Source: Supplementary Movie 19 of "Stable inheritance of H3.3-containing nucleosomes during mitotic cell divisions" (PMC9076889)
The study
The authors tag histones H3.1 and H3.3 with SNAP in mouse embryonic stem cells, label the existing (parental) protein with a dye pulse, wash the dye out, and follow the labelled histone in single living cells. They test whether DNA replication proteins affect what happens to it.

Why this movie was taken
It is one of a set comparing wild-type and mutant cells that carry a cell cycle reporter. This one is a double mutant: Mcm2-2A (Mcm2 defective in histone binding) plus Pole4 knockout. Left panel, green: mAG-geminin, a reporter expected to be high in S and G2 and low in late mitosis and G1. Right panel, magenta: parental H3.3-SNAP labelled with 647-SiR; H3.3 made after the wash is not labelled. Spinning-disk maximum projections of a 21 µm z-series (3 µm steps). Imaging was every 20 min for 16 h; the frames shown have no clock, and how much of the 16 h is included is not stated. Scale bar 10 µm.

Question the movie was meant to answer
How do the total labelled H3.3 signal and the geminin signal behave over time in a double-mutant cell and any progeny?

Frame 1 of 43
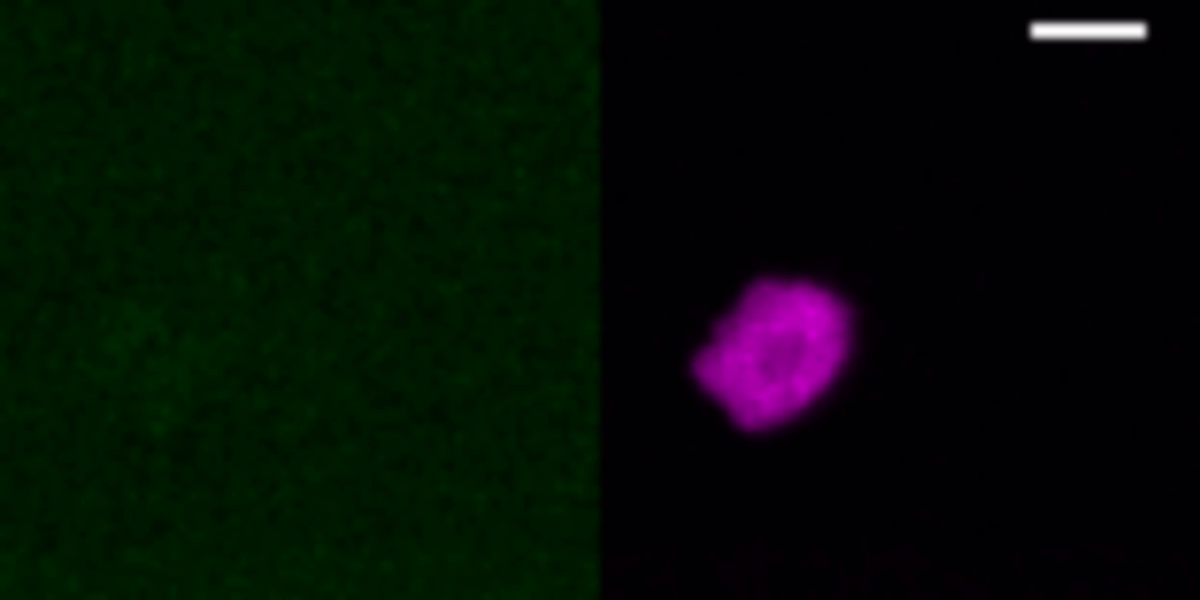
This mouse embryonic stem cell is in interphase, most likely G1 or very early S. Its parental H3.3 fills a single nucleus about 13 µm across, with no condensed chromosomes, while geminin barely rises above background, if at all. In somatic cells APC/C-Cdh1 keeps geminin degraded in G1 and releases it around S-phase entry, so low reporter fits a cell that has not replicated much DNA. The reading is only probable: weak expression could look the same, and in mouse pluripotent cells APC/C is partly suppressed and endogenous geminin is reported to persist in G1 (PMC3083515). The dimmer patch inside the nucleus is probably a nucleolus, where histone-bearing chromatin is sparse.

Because only H3.3 present at the dye pulse is labelled, the cell cannot replenish this signal; it can only retain the histone, lose it through eviction and degradation, or divide it between daughters. Bleaching would also lower it. At replication forks, parental H3-H4 is displaced ahead of the helicase and recycled onto the new strands. From other work, Mcm2 helps pass it to the lagging strand, and Pole3-Pole4 on polymerase epsilon to the leading strand. This cell has both routes impaired, so the test is whether it loses labelled H3.3 as geminin reports S phase, beyond what turnover outside replication would remove. One frame gives only the starting level.

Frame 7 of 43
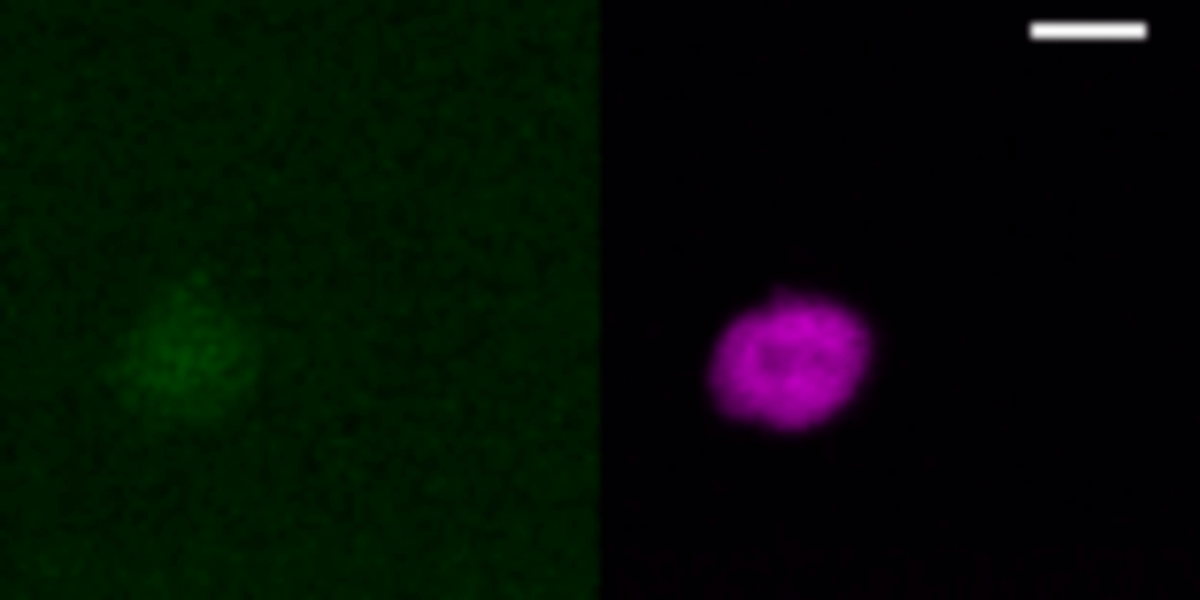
The cell has probably left G1 and begun S phase: mAG-geminin climbs out of background, faintly by frame 4 and clearly by frame 7, and it sits over the nucleus that holds the labelled H3.3. If every 20-min frame was kept, this took about 2 h. The gradual rise fits APC/C-Cdh1 being switched off, so newly made reporter is no longer destroyed. It supports the earlier G1 or very early S reading, though geminin marks the start of replication only indirectly.

Parental H3.3 shows no obvious drop over these frames. If forks are running, few probably have passed through labelled chromatin yet, so early loss could be too small to see, and the double mutant's recycling defect is still untested.

The nucleus also deforms, with a deep notch and small lobe in frames 2 to 4 that mostly smooth out by frame 7. In frames 2 to 4 a faint spot in the geminin channel sits in or just beside the notch. It may be reporter or autofluorescence in a centrosome, Golgi or lysosome cluster, so cytoskeletal force from that site is one plausible cause of the dent; pressure from unlabelled neighbours is another. The chromatin stays uncondensed, so this is not mitosis.

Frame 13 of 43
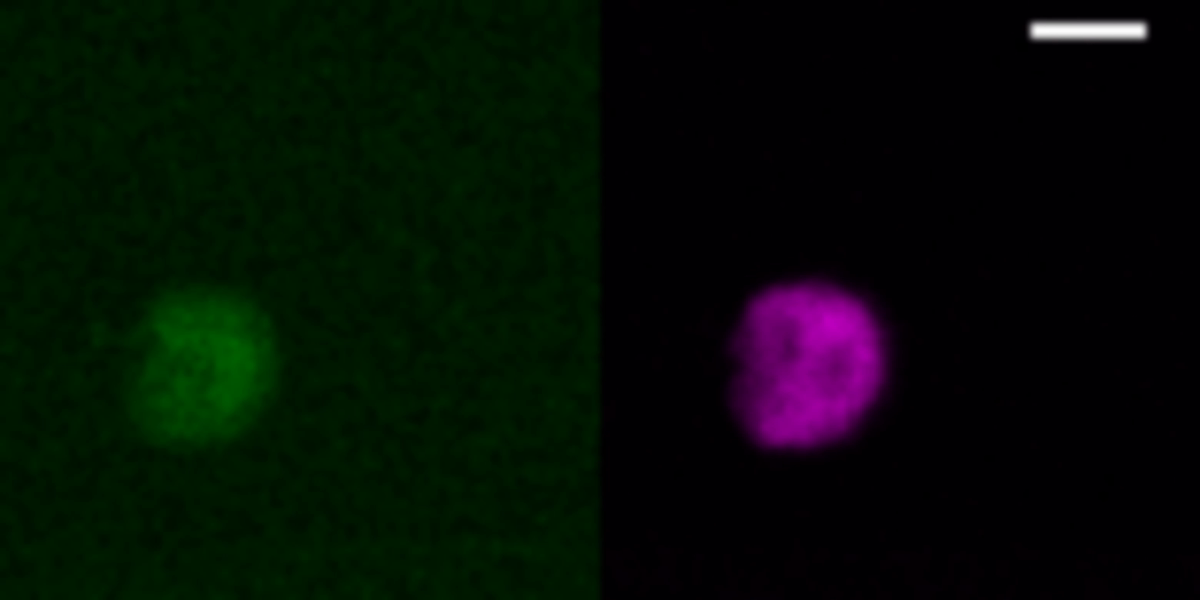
The cell is moving further into S phase: mAG-geminin accumulates fairly steadily from frame 7 to 13 and now fills the nucleus well above background. That fits continued synthesis with APC/C-Cdh1 held off. If every 20-min frame was kept, this took about another 2 h, so many forks have probably now passed through labelled chromatin.

The nucleus also covers more area, roughly a fifth more in projection, as expected if it grows while DNA and new, unlabelled histones are added, though flattening would look similar. Parental H3.3 looks slightly dimmer per area, with clearer dark patches that are probably nucleoli. Spreading the same histone through a larger nucleus could explain much of this. A maximum projection does not sum the whole nucleus, so neither loss nor full retention in the double mutant can be judged by eye. Any loss so far is not abrupt.

The nuclear outline keeps changing, but chromatin remains uncondensed and the cell has not entered mitosis.

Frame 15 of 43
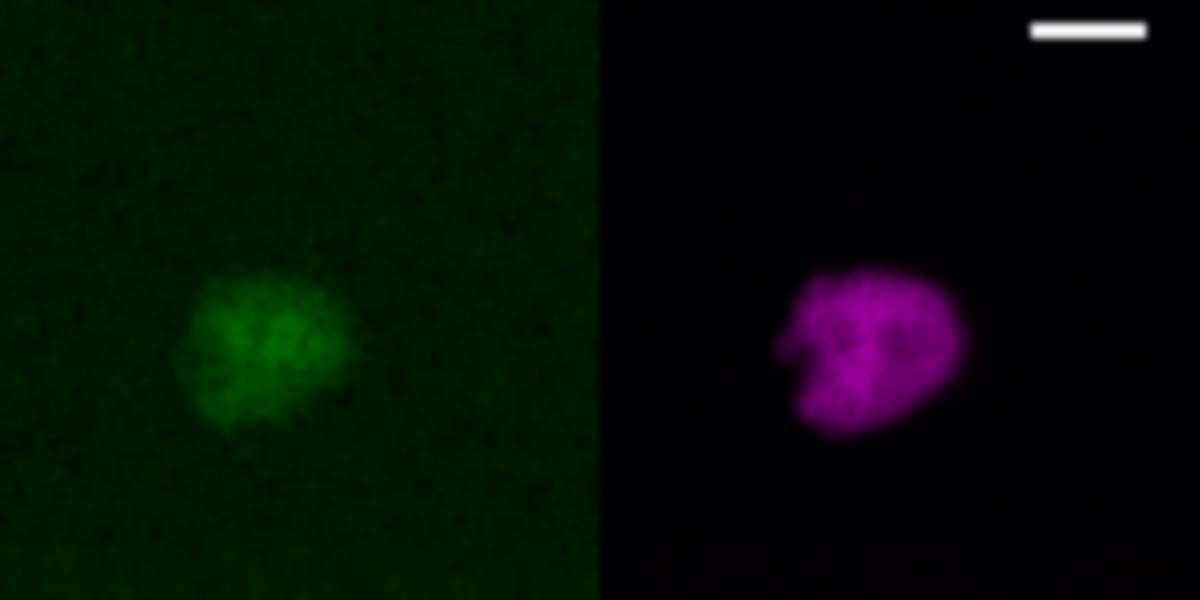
The cell stays in S phase while its nucleus is being moved and bent. Geminin is as high as before or slightly higher, so APC/C-Cdh1 evidently remains off, and the uncondensed chromatin shows the cell has not entered mitosis. If every 20-min frame was kept, geminin has been clear for under 3 h; mouse embryonic stem cells in serum are reported to cycle in 11 to 14 h with a G1 of about 2 h (PMC6541595), so G2 would be early.

The nucleus shifts about 6 µm in two frames, and a cleft deepens on its trailing side, leaving a small lobe of H3.3-bearing chromatin beside it. The lobe is probably a bulge of a soft nucleus squeezed by the cytoskeleton, centrosome region or unlabelled neighbours, as in the earlier notch. Stage drift could add to the displacement but would not reshape the nucleus.

Parental H3.3 looks slightly dimmer per area, again as the nucleus covers a little more area. Reshaping alters a maximum projection, so this could be redistribution, bleaching or real loss. The two frames show no sudden loss of parental histone, but do not settle whether slow replication-linked loss is under way.

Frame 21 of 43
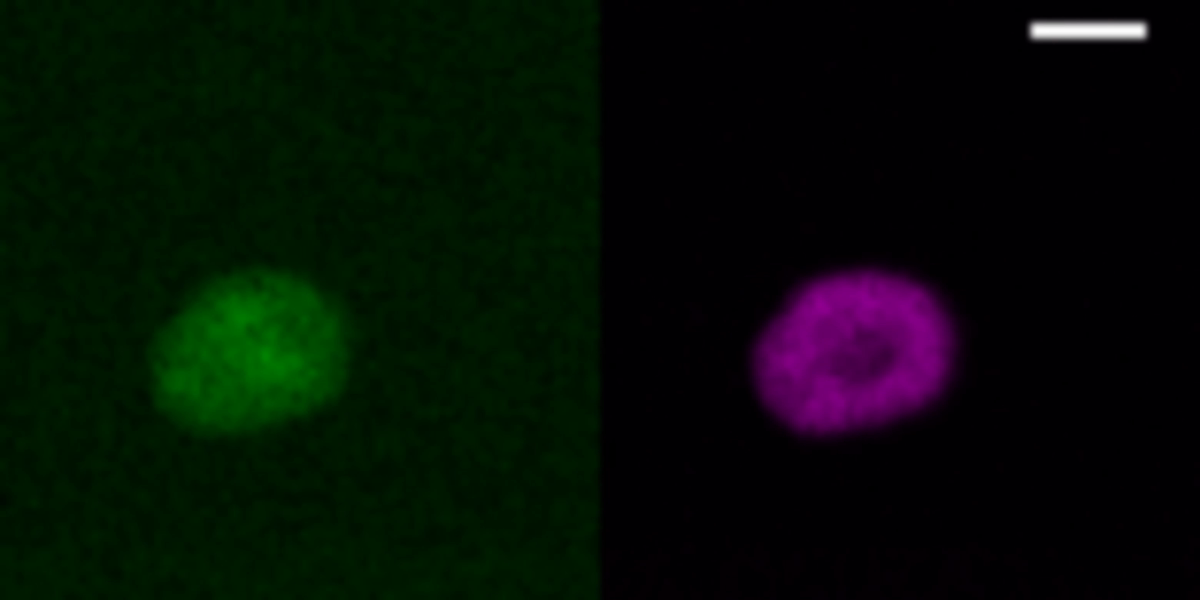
The cell carries on through S phase, probably its middle or later part: geminin rises by about a third from frame 15 to 21, so APC/C-Cdh1 is still off. Chromatin shows no condensation toward mitosis. If every 20-min frame was kept, about 4.5 h have passed since geminin became clear, though the reporter cannot separate late S from G2.

The nucleus recovers its smooth oval shape by frame 17, and its small lobe merges back into the outline. That supports a temporary bulge of a soft nucleus over a detached fragment; a shallower dent in frame 20 also relaxes within one frame.

A large, central H3.3-poor region becomes distinct by frames 19 to 21. It is probably a nucleolus, enlarged, fused from smaller ones, or better exposed as the nucleus flattens or turns. By frames 20 and 21 geminin is brighter over it than over the surrounding chromatin, so it is not simply a thin spot. The nucleus now covers 15 to 20% more area than at frame 15, while parental H3.3 is less than 10% dimmer per area. Spreading of the same histone through a larger nucleus can therefore explain the dimming here, and the interval gives no sign of net loss, although a maximum projection could hide a small one.

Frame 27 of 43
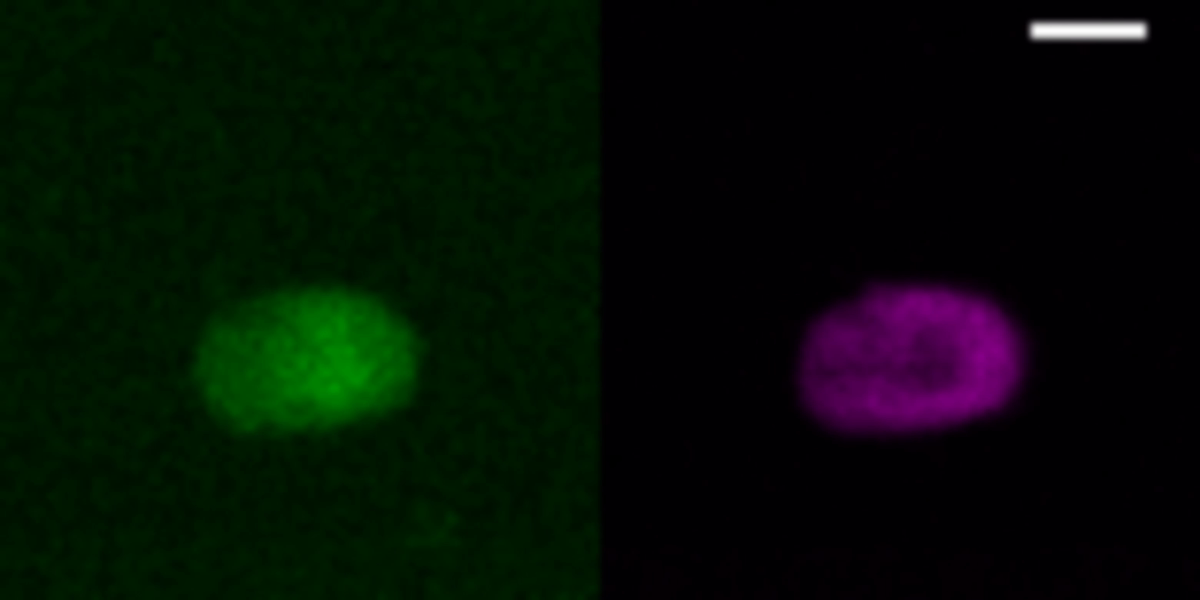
The cell is probably in late S phase or already in G2. Geminin rises by roughly another fifth, so APC/C-Cdh1 remains off, and the chromatin stays uncondensed with no sign of mitosis. If every 20-min frame was kept, geminin has been clear for about 6.5 h. Mouse embryonic stem cells in serum are reported to cycle in 11 to 14 h with about 2 h of G1 (PMC6541595), and they have short gap phases (PMC4756311), so much of this time should be S phase; the reporter cannot mark where it ends.

The nucleus is nearly round at frame 22, then lengthens from frame 25 to about 19 µm by frame 27, shifting 4 to 5 µm in the last step, probably as the cell moves or spreads. Its trailing end dims for both H3.3 and geminin. Because chromatin-bound histone and a soluble reporter fall together, that end is probably thin or out of focus rather than locally stripped of histone.

The H3.3-poor region persists while geminin stays strong over it, which supports a nucleolus over a thin spot. Elsewhere parental H3.3 is only slightly dimmer as geminin rises. Geminin's rise argues against a thinner nucleus as the whole cause, but bleaching and slow loss remain inseparable.

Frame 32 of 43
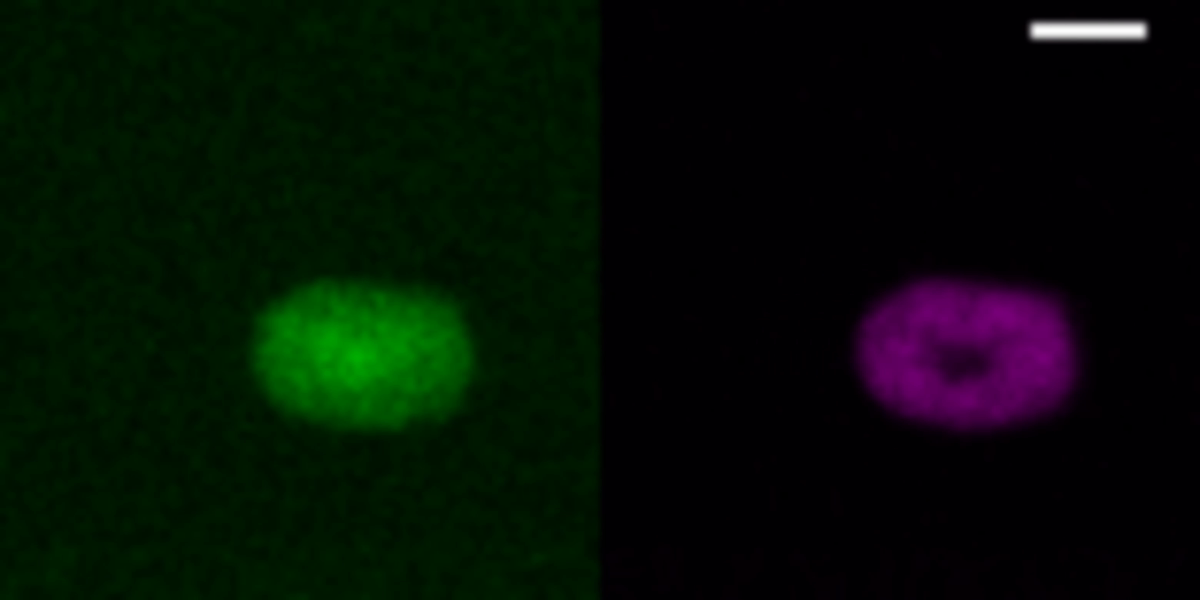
The cell is still in interphase, in late S phase or, more likely as time passes, G2. Geminin continues to accumulate, rising by about a fifth over these five frames, so APC/C-Cdh1 remains off, and the H3.3-bearing chromatin shows no condensation toward mitosis. If every 20-min frame was kept, geminin has been clear for about 8 h.

The H3.3-poor region becomes sharper, and the geminin peak overlaps it as both change position inside the nucleus; geminin there is about 1.4 times as bright as over the surrounding chromatin. This strengthens the nucleolus reading and suggests that the reporter partly concentrates there, or that dense chromatin excludes some of it.

The end that was dim in frame 27 regains H3.3 within a frame or two. Labelled histone cannot be remade, so this supports a thin or out-of-focus end over local stripping. Elsewhere parental H3.3 is at most slightly dimmer in a nucleus of similar area: the double mutant still holds much of its label, and any loss is gradual and inseparable from bleaching.

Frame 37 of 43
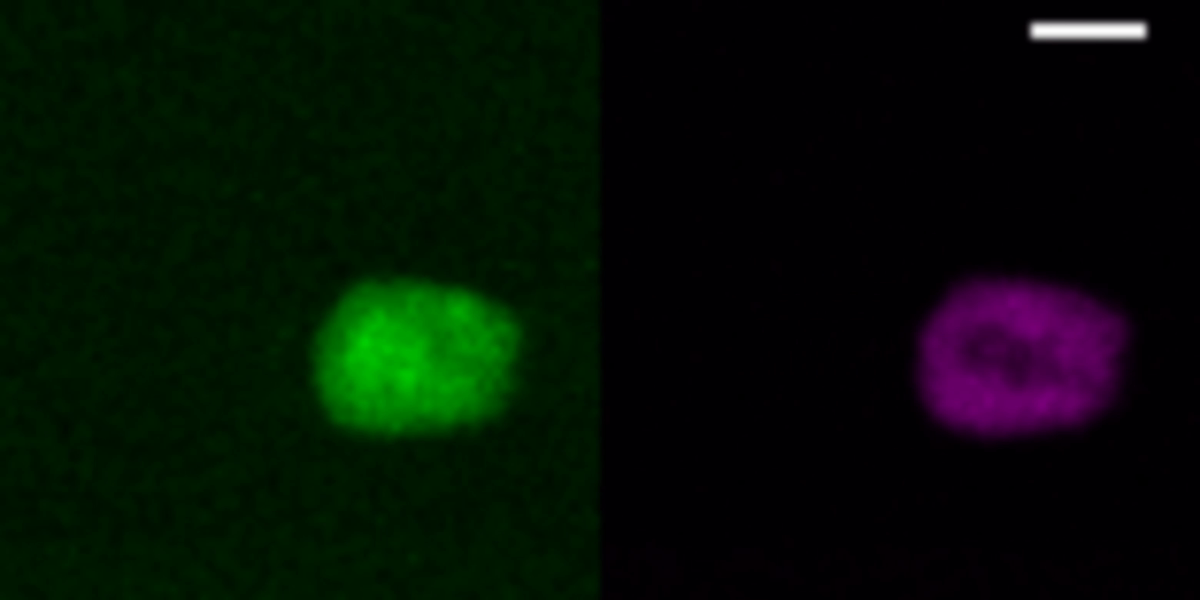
The cell is still in interphase, by now most likely G2. Geminin rises by about a third from frame 32 to 37, most of it between frames 33 and 35, so APC/C-Cdh1 remains off and reporter is still being made faster than it is lost. If every 20-min frame was kept, geminin has been clear for about 10 h without visible chromosome condensation, although a long S phase cannot be excluded.

The nucleus shortens and rounds at frames 35 and 36, then a notch cuts into one side. By frame 37 it has largely filled out again and shifted about 3 µm toward that side. Centrosomes and dynein can indent the envelope before mitosis in other cells, but similar notches appeared early in this movie and this one relaxed, so transient squeezing is more likely.

In frame 36, both H3.3 and geminin dim beside the notch, as expected where the nucleus is thinned or indented, whereas the neighbouring H3.3-poor nucleolus keeps strong geminin. Parental H3.3 shows no abrupt loss; any further decline is small, even as geminin brightens.

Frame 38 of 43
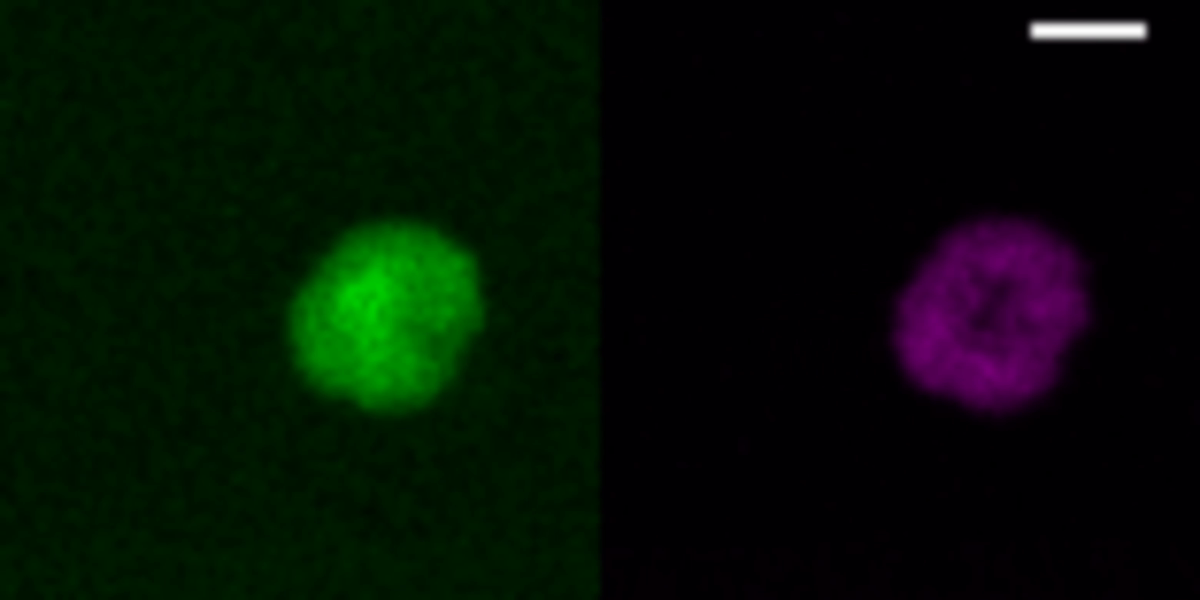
The cell remains in interphase, probably G2, and its nucleus becomes rounder while moving about 4 to 5 µm in one step. The nucleus goes from an oblong of roughly 18 by 14 µm to about 17 by 15 µm, with only slightly more projected area, so this is mostly reshaping rather than growth. Cell rounding before mitosis could do this, but this nucleus has rounded and relaxed before, so it is not yet a reliable sign of division.

Geminin holds its level per area and stays sharply confined to the nucleus, so APC/C remains inactive toward it and the nuclear envelope is evidently still intact. Parental H3.3 looks a little more mottled, and its nucleolar gap is smaller and less clear-edged. That might be early chromatin compaction with nucleolar change, or simply a turned nucleus; no chromosomes are resolved. H3.3 is marginally dimmer per area as the nucleus covers a little more, so the double mutant shows no abrupt loss here.

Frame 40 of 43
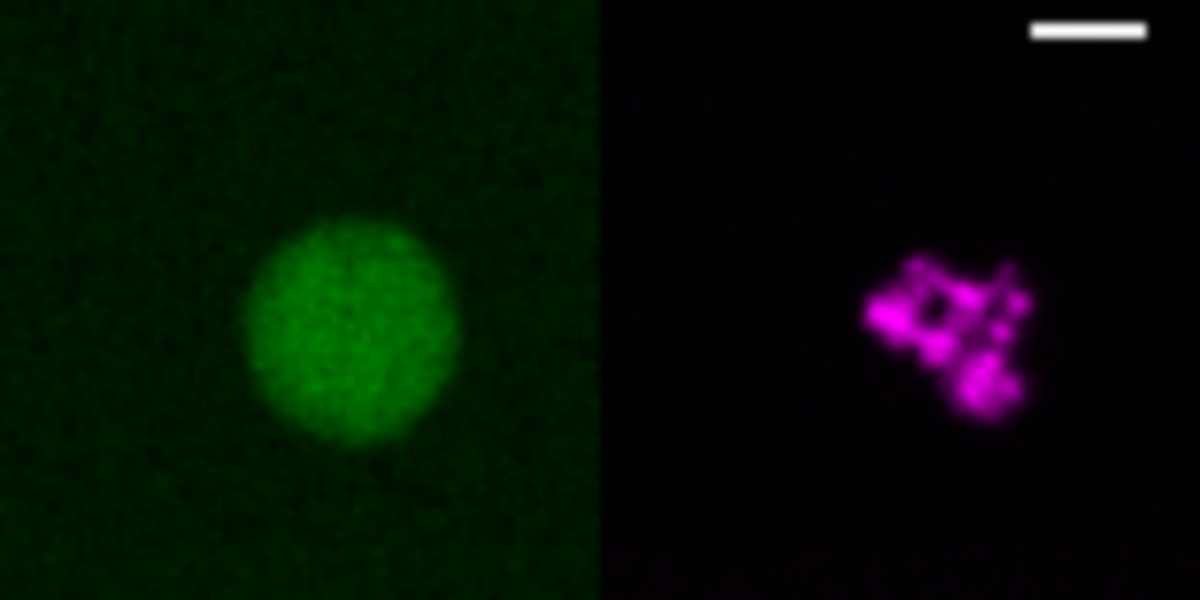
The cell has entered mitosis and is most likely in prometaphase. At frame 39 the nucleus is still closed and oval, keeping geminin inside, with H3.3 slightly more mottled; one frame later, nominally 20 min, H3.3 marks condensed, clumped chromosomes with gaps between them, not yet aligned in a plate. Geminin now fills a round cell about 19 to 20 µm across and has lost its nucleolar concentration, so the nuclear envelope has broken down. Its fall in brightness probably reflects mostly dilution into the cytoplasm; strong remaining signal suggests APC/C has not yet destroyed most of it.

The mottling at frames 38 and 39 now looks more like early compaction, and the preceding stage was evidently G2.

H3.3 brightens sharply because the same labelled histone is packed into less space, since new H3.3 is unlabelled. The double mutant therefore carries substantial parental H3.3 on its chromosomes into mitosis, with no obvious cytoplasmic pool, but this peak brightness cannot measure total retention.

